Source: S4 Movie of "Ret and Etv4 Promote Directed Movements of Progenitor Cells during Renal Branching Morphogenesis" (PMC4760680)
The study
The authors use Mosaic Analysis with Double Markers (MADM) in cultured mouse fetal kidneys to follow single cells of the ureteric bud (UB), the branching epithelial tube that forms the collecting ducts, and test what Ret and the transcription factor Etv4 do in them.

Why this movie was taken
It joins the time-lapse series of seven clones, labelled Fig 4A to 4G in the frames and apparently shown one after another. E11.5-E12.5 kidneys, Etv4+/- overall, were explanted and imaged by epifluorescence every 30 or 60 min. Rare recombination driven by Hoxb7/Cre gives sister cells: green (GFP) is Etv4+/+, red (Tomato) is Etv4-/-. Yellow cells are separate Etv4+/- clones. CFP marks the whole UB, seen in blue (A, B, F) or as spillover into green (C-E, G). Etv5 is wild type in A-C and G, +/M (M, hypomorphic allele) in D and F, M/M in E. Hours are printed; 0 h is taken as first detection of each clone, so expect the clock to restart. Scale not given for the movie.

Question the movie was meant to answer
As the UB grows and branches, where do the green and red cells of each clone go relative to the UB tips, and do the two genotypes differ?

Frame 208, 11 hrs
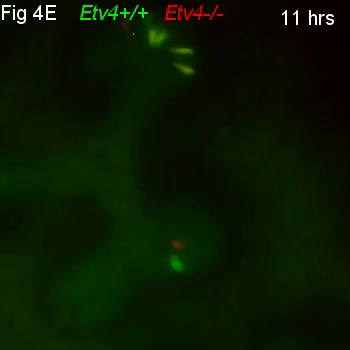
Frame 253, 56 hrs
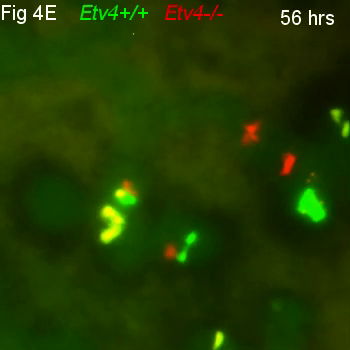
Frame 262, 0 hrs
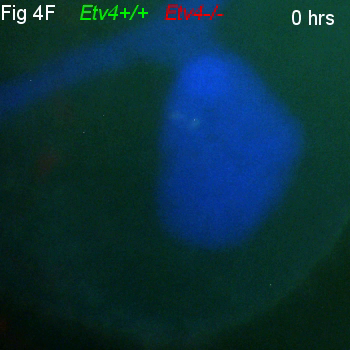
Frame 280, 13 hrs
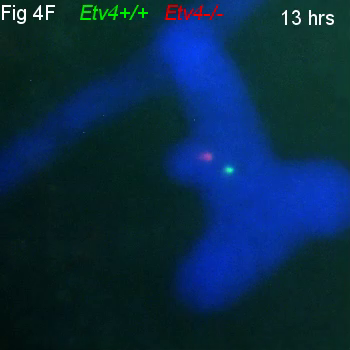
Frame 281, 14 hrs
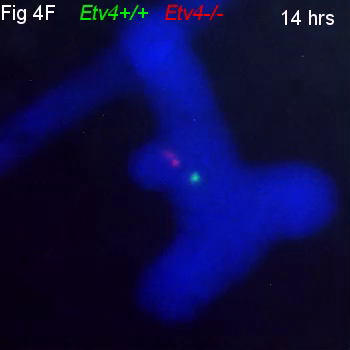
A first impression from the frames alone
A double-labelled cell meets the Etv4+/+ group and only orange specks remain. Seen: a double-labelled body lies distal to the GFP cells at 17 h and close beside them at 27 h. At 37 h yellow-orange granules lie within the GFP group, and at 48-58 h a few persistent orange specks sit at its edge while the GFP mass fills the spot. Inference: one Etv4+/- cell may have died and been partly engulfed or cleared among fitter Etv4+/+ neighbours, which would look like cell competition by elimination as well as by position. Sorting would then involve loss of weaker cells in an Etv5 M/M kidney. The body could also have moved out of focus, or been overlaid by the bright GFP cells.

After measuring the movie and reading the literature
A dying labelled cell; competition untested
In a cultured mouse kidney, one red-and-green cell breaks into orange crumbs while touching green genetically normal cells, but three other such cells broke up without visibly touching a green cell, so this looks like cell death and is not evidence that fitter neighbours eliminated it.

Two things cannot be tested here: what killed the cell, and whether another cell swallowed it. The movie is flat, has no death or lysosome marker, and holds too few events for rates.

What is seen is firm. In clone E, in an Etv5 M/M kidney, a double-labelled body brightens as one object from about 17 h and meets the green Etv4+/+ cells near 31 h. Between 34 and 35 h it turns into granules. Orange specks then stay at the edge of the green group until the last real frame, moving with the tissue. Fixed debris would not move so, and defocus would not sharpen one body into several grains. The final five frames are held copies.

Four double-labelled cells clearly break up in this movie: this one, two at another tip of the same kidney, and one in clone G, where Etv5 is normal. Only one of the four visibly touched a green-only cell. A recheck narrowed this: a green-only cell is in the upper field, 60-90 px from the dying pair, and part of that tip is hidden, so I claim no visible contact, not absence of green cells. In E another yellow body lies against a green cell for about 12 h and stays whole. So visible contact was not needed in three deaths and not sufficient in one survivor. That weakens the competition reading without excluding it.

One count goes the other way: all four clear break-ups were double-labelled. Yellow cells may be weaker or simply easier to see breaking. There is no full denominator, and a red cell in D may also fragment.

The debris shifts toward red. For the upper pair R/G rises from 0.70 to 1.51, mostly by loss of green; the G cell behaves alike, and the focal specks read 1.21-2.37 after local background removal against about 0.7 before. Acid dimming of GFP after uptake is one explanation; bleaching or breakdown are others. At least two specks lie outside the green mass.

The authors report that dying Ret-clone cells fragment and disappear, rarely, probably through culture. Fig 4E shows our cell and its remains without comment; Figs 5 and 7 and S1 Fig do not address death. Uptake of dead cells by ordinary tissue cells, kidney-derived included, is known. What remains is a small addition: day-long, red-shifted debris. Death is well supported, uptake open, competition unlikely. Counting deaths by colour and contact across all 44 kidneys would decide.

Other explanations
1. Elimination by fitter Etv4+/+ neighbours: about 8%. For: contact about 4 h before break-up; Etv5 M/M kidney; all clear deaths double-labelled; and green-only cells in the upper tip at a distance, or out of frame, cannot be excluded. Against: 3 of 4 break-ups without visible contact, one in an Etv5 +/+ kidney; in E a yellow body stays against a green cell for about 12 h (frames 244-256) without breaking, and the yellow clone nearby enlarges. One survivor against one death in contact gives no rate.
2. Defocus or overlay by bright GFP cells: about 5%. For: epifluorescence; the D cell shows that granular look and blur are hard to separate. Against: sharp granules appear in one hour with neighbours in focus.
3. Division: about 3%. Compact just before, but many granules and no daughter pair follow.
4. Fixed autofluorescent grains: about 1%. Not seen before 35 h; they move with the tissue.
5. Light, culture or fluorophore stress: a possible cause of death, not an alternative to death; no unlit control.

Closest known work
Nearest, opened by passages and figures: PMC4760680 itself. Same: fragmentation of labelled UB cells in this culture system. Differs: Ret clones, single-label cells, fragments that disappear. Left as new: debris that persists about a day and shifts toward red, in double-labelled cells of Etv4 clones.
PMC4974664 (opened, passages): YAP-overexpressing cells excluded from UB tips; caspase-3-positive UB cells rare in Nf2 mutants and controls. No live death.
PMC6695441 (opened, passages): normal tissue cells, kidney-derived included, engulf dead cells in vitro. Differs: necrotic prey, not UB.
PMC9496469 (opened, passages): loss of Bim changes UB branching; no live clearance in the passages read.
PMC8085119 (not opened, abstract only): apoptotic blastocyst cells removed by neighbours.
PMC10820806 (not opened, abstract only): true competition by p53-mutant embryonic cells.

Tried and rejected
Automatic search for clusters of small red peaks: found the upper-tip debris but also fired on seams, noise and normal groups; discarded. R/G of the focal body after contact: contaminated by GFP. First-draft statement that the upper pair had no green neighbour in view: withdrawn; a green-only cell is in the field 60-90 px away, so only 'no visible contact' is kept. First-draft wording that the yellow clone multiplied: its area rose from 50 to 686 px (frames 225-255), but brightening inflates area, so cell number is not claimed. Competition as a rate comparison: cannot be run on 4 deaths and 1 contact survivor. D red cell: left ambiguous. Green-only and red-only deaths were looked for only in sampled frames.

